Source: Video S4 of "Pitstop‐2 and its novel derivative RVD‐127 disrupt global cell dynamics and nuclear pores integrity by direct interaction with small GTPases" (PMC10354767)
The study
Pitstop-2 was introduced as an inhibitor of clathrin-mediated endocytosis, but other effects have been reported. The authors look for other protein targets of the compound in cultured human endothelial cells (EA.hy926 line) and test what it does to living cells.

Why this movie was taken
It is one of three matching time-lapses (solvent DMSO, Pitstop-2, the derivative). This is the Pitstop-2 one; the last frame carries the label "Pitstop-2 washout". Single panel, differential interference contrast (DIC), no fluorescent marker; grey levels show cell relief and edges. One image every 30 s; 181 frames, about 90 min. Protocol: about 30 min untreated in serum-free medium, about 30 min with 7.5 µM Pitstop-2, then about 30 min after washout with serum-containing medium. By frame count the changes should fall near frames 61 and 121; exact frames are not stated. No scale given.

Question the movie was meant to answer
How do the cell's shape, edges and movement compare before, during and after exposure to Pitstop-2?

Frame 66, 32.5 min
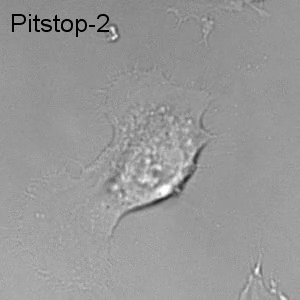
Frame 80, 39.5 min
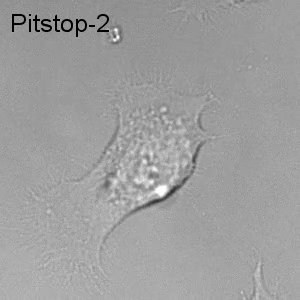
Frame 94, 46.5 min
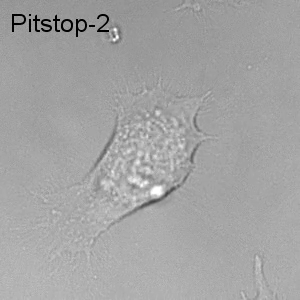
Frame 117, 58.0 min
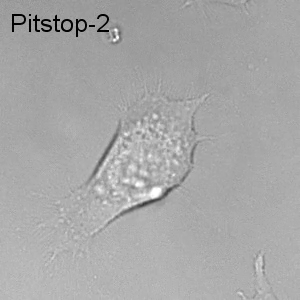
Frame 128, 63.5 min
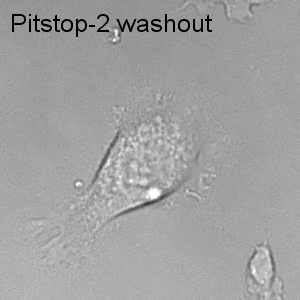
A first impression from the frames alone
Ruffling stops within about 1.5 min of Pitstop-2 and restarts within about 1.5 min of washout, while contraction and granule movement continue. Seen: the thick ruffle on the upper fan is in pieces at 30.5 min and gone by 31.5 min. No ruffle returns for almost 30 min. Folded sheets reappear from 61.5 min. Meanwhile margins recede, anchors slip and granules rearrange, so the cell is neither dead nor globally frozen. Inference: such a fast, selective, reversible loss of sheet protrusion looks more like a block of Rac1, Arp2/3 or their membrane recruitment than slow depletion of recycled membrane or integrins. Smooth arcs and spikes with no lamellipodia also match known Rac-deficient behaviour. According to the notes, the matching DMSO cell kept ruffling. This points to a target other than clathrin, but one cell without a marker cannot prove it.

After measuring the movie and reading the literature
Drug halts cell-edge ruffling within minutes, reversibly
Within about one to five minutes of adding Pitstop-2, the waving edge sheets stop in all three cells in view and start again within minutes of washout, which is what the source paper itself reports and attributes to the drug blocking the protein Rac1.

What is untested comes first: no movie here measures Rac1, and no active-Rac1 rescue or clathrin depletion was found for this assay. The cause is inferred; the stop and restart are seen.

A crawling cell pushes out thin sheets that fold back as ruffles. In this movie they are active for half an hour, then stop in 3 of 3 cells in view, one whole and two at the frame edge. In the central cell the bright ruffle pixels of the upper fan fall from 235 to 109 between frames 61 and 63, and the lower-left front is flat by 64-67. The neighbours take up to about 5 min, longer than the first reader's title. After the washout label at frame 121 all three restart, with first activity at 1-1.5 min and clear sheets by 1.5-3.5 min. Cell-free noise is flat and drift small in the drug window.

The central cell is not frozen. Its fan edge recedes 26 px, slowing as it goes, and granule texture changes over 10 min more than the nucleus does, some of it perhaps passively. This does not generalise: RVD-127 cells become nearly still inside.

The stop repeats in the RVD-127 movie, 6 of 6 edge zones, and in the Pitstop-2 AFM movie, 1 of 1 cell. The DMSO cell and the pre-drug AFM cell keep ruffling. Two control results cut the other way: a DMSO neighbour quietens briefly at solvent addition and recovers, and DMSO activity declines overall. Washout also adds serum, but the DMSO cell given the same change shows no burst, which favours drug removal as the trigger, in one movie.

The source paper already reports this. It describes lamellipodial arrest within minutes, shows it by AFM at 1-1.5 min, measures collapse and recovery of displacement in 20 cells, shows F-actin lost from lamellipodia, and presents Rac1 binding and blocked Rac1-PAK interaction at a dose that barely changes transferrin uptake. Rac1-null fibroblasts lack sheets but keep filopodia, and earlier work showed Pitstop-2 acting without its clathrin site.

I put Rac1 block as main cause at 0.7. Actin itself remains the chief rival, because beta-actin is the protected DARTS band and cells soften even with an actin stabiliser.

What is left as new is small: per-frame timings, and a change of direction on restart in one cell, which the RVD-127 cell does not repeat. The finding is real, well read from stills, and the paper's own.

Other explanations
1) Direct action on actin, or broad actin disassembly (about 0.15 as main cause). For: beta-actin in DARTS, gradual loss of the cortical network, softening despite jasplakinolide. Against: sheets go first while spikes and retraction persist. 
2) Loss of membrane-protein mobility or general uptake block (about 0.07). For: Pitstop-2 blocks clathrin-independent uptake even after clathrin knockdown; reduced mobility has been proposed. Against: that work used 20 uM; here transferrin uptake is barely changed at 7.5 uM (text of Fig. S4). 
3) Clathrin block starving the edge (about 0.03). Against: minute-scale onset and little uptake block at this dose; Fig. 1a shows block at 30 uM. 
4) Fluid exchange or solvent (about 0.05 for the stop). For: the DMSO neighbour's brief drop. Against: that neighbour recovers within the solvent window and the DMSO main cell ruffles throughout. 
5) Serum, not drug removal, causes the restart (about 0.15). Washout medium contains serum. Test run: the DMSO cell gets the same change and shows no burst (top zone 11.3 to 7.2, then 4.3%; whole field 0.85 to 0.50%). That argues against serum alone, in 1 movie; serum may still aid drug removal.

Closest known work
PMC10354767 (source, opened): same movie, phenomenon, reversibility and Rac1 explanation; new here are only per-frame timings. PMC3817791 (opened): Rac1-null fibroblasts lack lamellipodia and ruffles but form filopodia; same phenotype by genetics, chronic rather than acute and reversible. PMC4021354 (opened): Pitstop 2 blocks uptake in cells whose clathrin lacks its proposed site; same off-target conclusion, no ruffling in passages returned. PMC3448704 (opened): clathrin knockdown does not rescue the block of clathrin-independent uptake; different readout, 20 uM. PMC4421796 (not opened, abstract opening only): Pitstop-2 off-target at nuclear pores.

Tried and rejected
Focus or contrast loss: rejected, cell-free noise flat. Drift or repeated frames: rejected for the drug window. Solvent effect: rejected as the main cause, but the DMSO neighbour drops briefly at addition and the DMSO activity index halves overall. Serum as sole cause of restart: no burst in DMSO washout. Total freeze: rejected for the Pitstop-2 cell, but RVD-127 comes close to it, so continued internal motion does not generalise. Spread area: unreliable on faint margins and text labels, not used. AFM bright-pixel fraction: overlaps between control and drug, not relied on.

